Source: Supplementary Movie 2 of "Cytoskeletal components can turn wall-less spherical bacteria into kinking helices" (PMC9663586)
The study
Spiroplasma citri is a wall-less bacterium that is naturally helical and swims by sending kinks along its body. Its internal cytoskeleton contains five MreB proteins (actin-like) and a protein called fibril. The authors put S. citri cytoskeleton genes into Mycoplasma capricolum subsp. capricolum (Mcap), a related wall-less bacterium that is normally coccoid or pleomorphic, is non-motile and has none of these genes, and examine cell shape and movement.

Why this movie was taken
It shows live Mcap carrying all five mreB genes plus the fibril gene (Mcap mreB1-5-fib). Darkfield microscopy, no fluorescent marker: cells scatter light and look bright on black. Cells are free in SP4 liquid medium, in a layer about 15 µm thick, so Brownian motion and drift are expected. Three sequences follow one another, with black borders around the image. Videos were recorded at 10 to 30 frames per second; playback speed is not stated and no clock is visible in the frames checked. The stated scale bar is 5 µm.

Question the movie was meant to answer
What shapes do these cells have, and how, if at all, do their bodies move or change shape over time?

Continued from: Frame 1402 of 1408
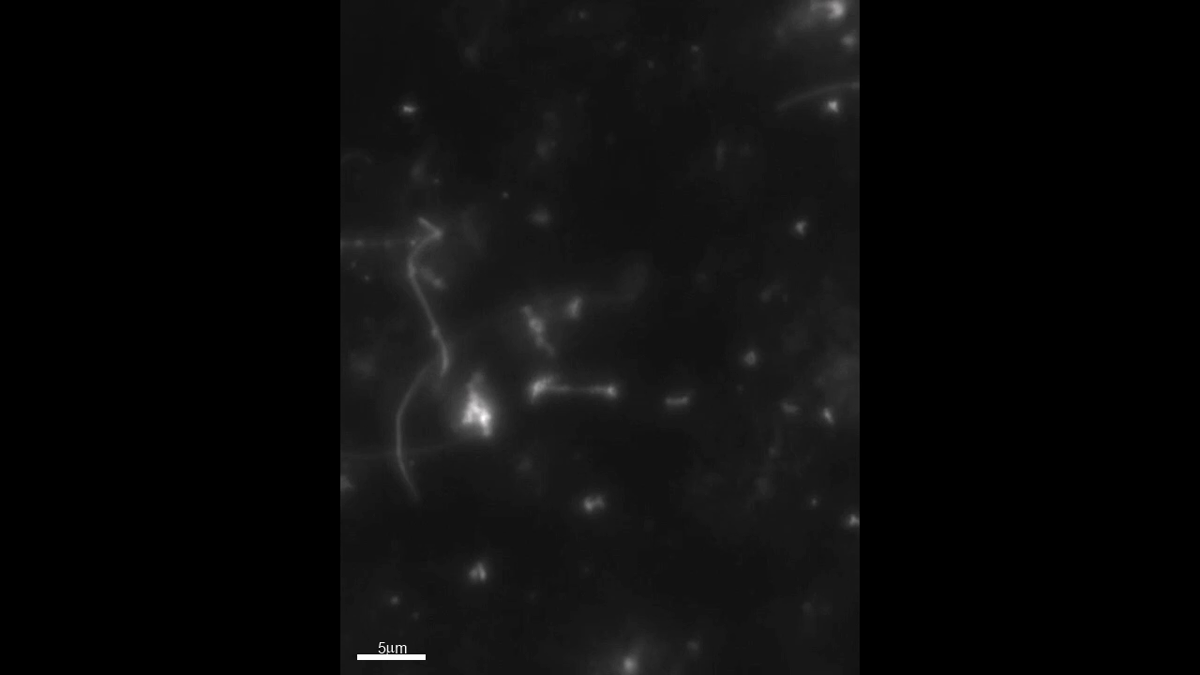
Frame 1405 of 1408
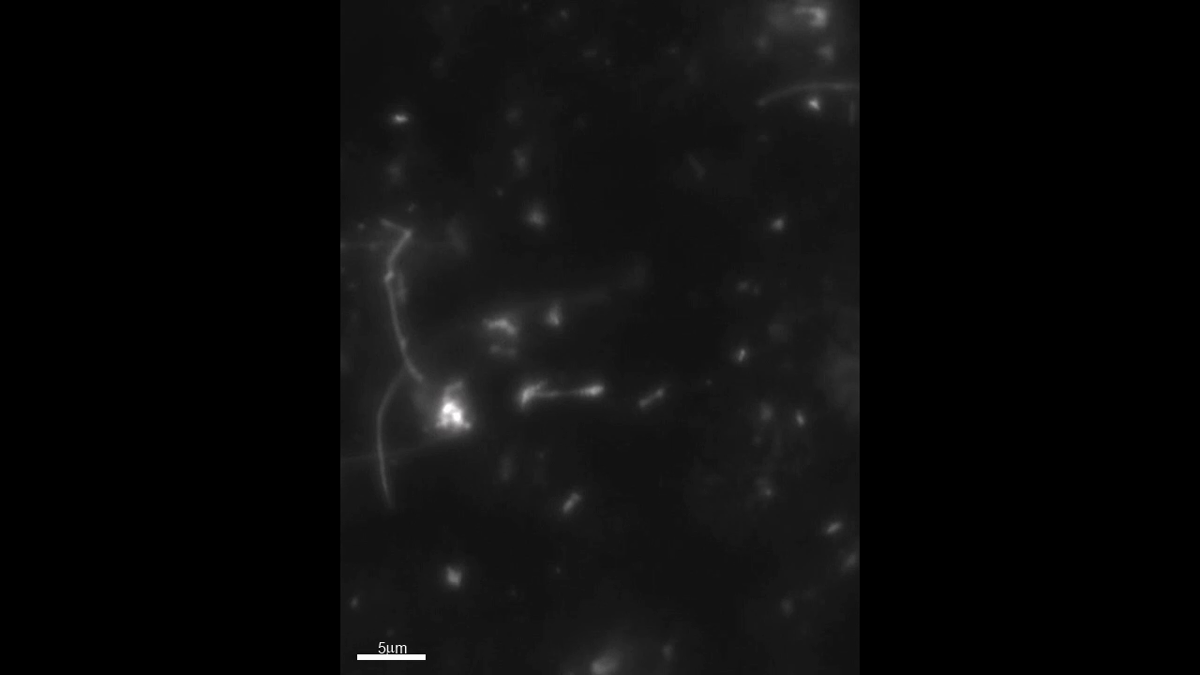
The arrowed filament again changes some bends and not others, as expected if separate sites flex semi-independently. The lower of the two upper bends opens from about 115 to roughly 135–140 degrees, while the upper corner stays near a right angle and the end segment stays on the same side, so half a roll does not explain this step. The lower end swings from curling toward the crossing filament to pointing at the clump. Local MreB–fibril rearrangement or thermal bending at flexible sites could do this. The whole field jumps by nearly 2 µm, about eight times the shift of the step before, so some time was probably skipped; how fast the filament, or the small rods that turn by 30 degrees, moved cannot be judged.

The filament's shift matches that of the clump, so drift is enough. The crossing filament's bow becomes slightly shallower. The small rod returns alongside the filament, and a bright spot marks the knot about 1 µm below the bend, so the bend is not at the knot itself.

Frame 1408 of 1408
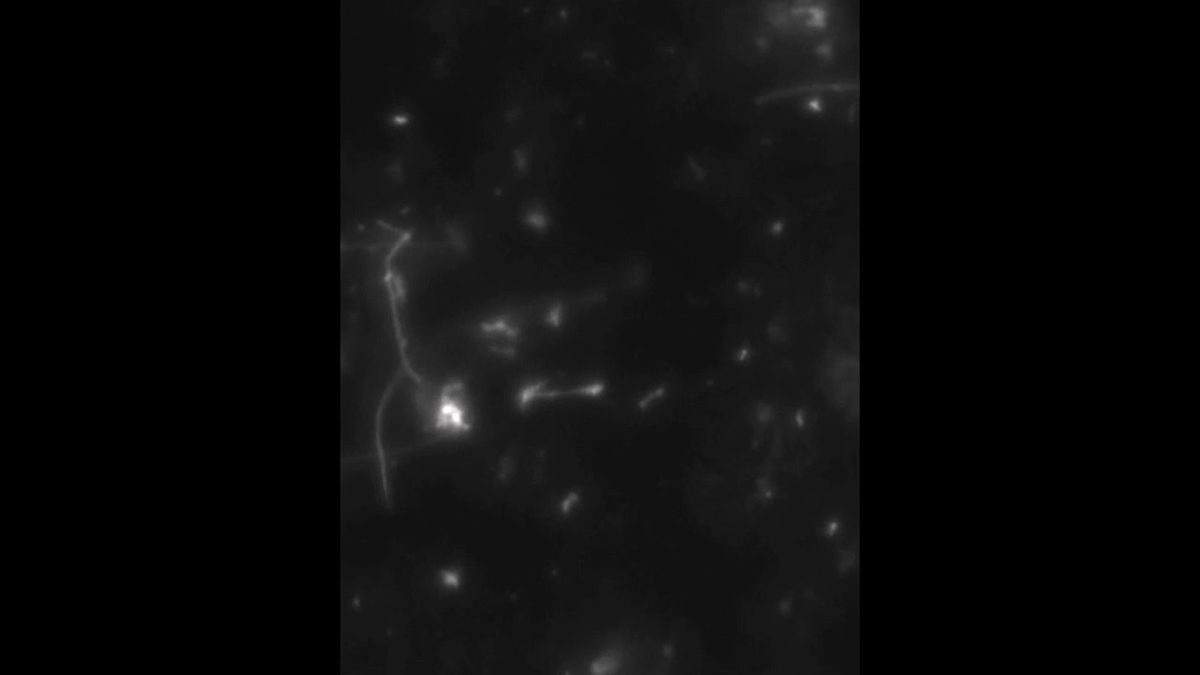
The arrowed filament keeps its bent shape in this last step, but the clump beside it does not move measurably either, so too little time may have passed to show that the folds persist against Brownian jostling. The upper corner stays near a right angle, the end segment remains on the same side, and the lower end still points toward the clump. The shallower bend lies about 1 µm above the bright knot. The bright spot could be a local thickening, with the small rod alongside adding to it.

Nothing drifts more than about 0.5 µm, and there is no swimming. Over the movie, cells with the same genes were coiled and passing kinks along the body, coiled without folding, or filamentous and bending at a few recurring sites. The MreB–fibril cytoskeleton probably shapes these bodies and drives the travelling kinks; whether it drives the filament's bends is less clear. Without a strain lacking these genes or an energy-depleted control, the movie alone cannot prove that bending is active.

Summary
Mcap has no wall and is normally coccoid or pleomorphic. Here *S. citri* MreBs and fibril probably form an internal scaffold that lengthens and sometimes coils the cell. In *Spiroplasma*, local changes in helix handedness send kinks along the body (PMC8432965).

In the first sequence (frames 64–529), a coiled cell about 5 µm long, with bright spots about 1 µm apart, repeatedly passes a sharp kink along its body and recovers its coil. The corner moves from one end region through the middle to the other end (frames 136–142, 310–319, 457–469, 502–508); a further kink reaches mid-body before tilt hides it (172–178). The cell rests nearly straight or gently curved between kinks. In the second (592–1048), a longer helix, 7–8 µm with spots about 1.3 µm apart, turns, drifts and bows smoothly but never folds sharply. In the third (1111–1408), a thin filament without a clear coil bends at several sites. It forms a zigzag by frame 1159, bows into a C by frame 1285 and is sharply cornered again by frame 1303. A crossing filament only bows smoothly. Drift accounts for most displacement.

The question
The movie answers most of it. Shape is clear: these cells include helices (frames 64, 928, 1048), long filaments (1111, 1285) and compact bodies, so the population is mixed. One helix passes kinks along its body, another keeps its coil without folding, and a filament bends reversibly. A sharp corner that travels along a coiled body fits kink propagation much better than thermal flexing. The filament's bends are less certain: local scaffold rearrangement, soft sites, rolling and Brownian motion could all contribute, and the view is held and then jumps twice (about frames 1300–1318 and 1384–1405), so speeds there cannot be judged. No handedness switch is resolved, and no cell swims convincingly; in thin medium Brownian motion dominates the displacement of *S. citri* too (PMC6244147). The movie has no strain lacking these genes and no energy-depleted control. In a companion movie, Mcap with the five MreBs but no fibril also coils and bends sharply, so fibril may not be essential.

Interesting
1. The first helix's kinks travel, two in succession from one end (frames 136–178) and later two from one end (457–508), with straight rests between. One end may start them, as the front does in *Spiroplasma*. I am fairly sure of the travel and unsure of the polarity, because tilt loses track of which end is which between the pairs. A related minimal cell carrying *Spiroplasma* genes also swims but covers little distance, perhaps because switching lacks cooperativity (PMC9710875). Faster three-dimensional tracking of handedness, with and without energy, would test this.

2. The filament's bends recur at a few places, about 3–3.7 µm apart along its body, with a 1 µm step beside the knot, yet change semi-independently (frames 1159–1405). These sites could be gaps or weak points in the scaffold, or places where it rearranges. I am fairly sure of the recurrence and unsure of the cause. Cryo-electron tomography and tagged MreB or fibril, imaged before and after energy depletion, could separate these.

3. Some cells have unusual connections: a filament with a side arm (frames 232–529), and a thin thread joining two bright ends (frame 1408). The scaffold might interfere with division, or cells may simply adhere. My confidence is low. Membrane and DNA stains with long time-lapse, compared with unmodified Mcap, would distinguish them.

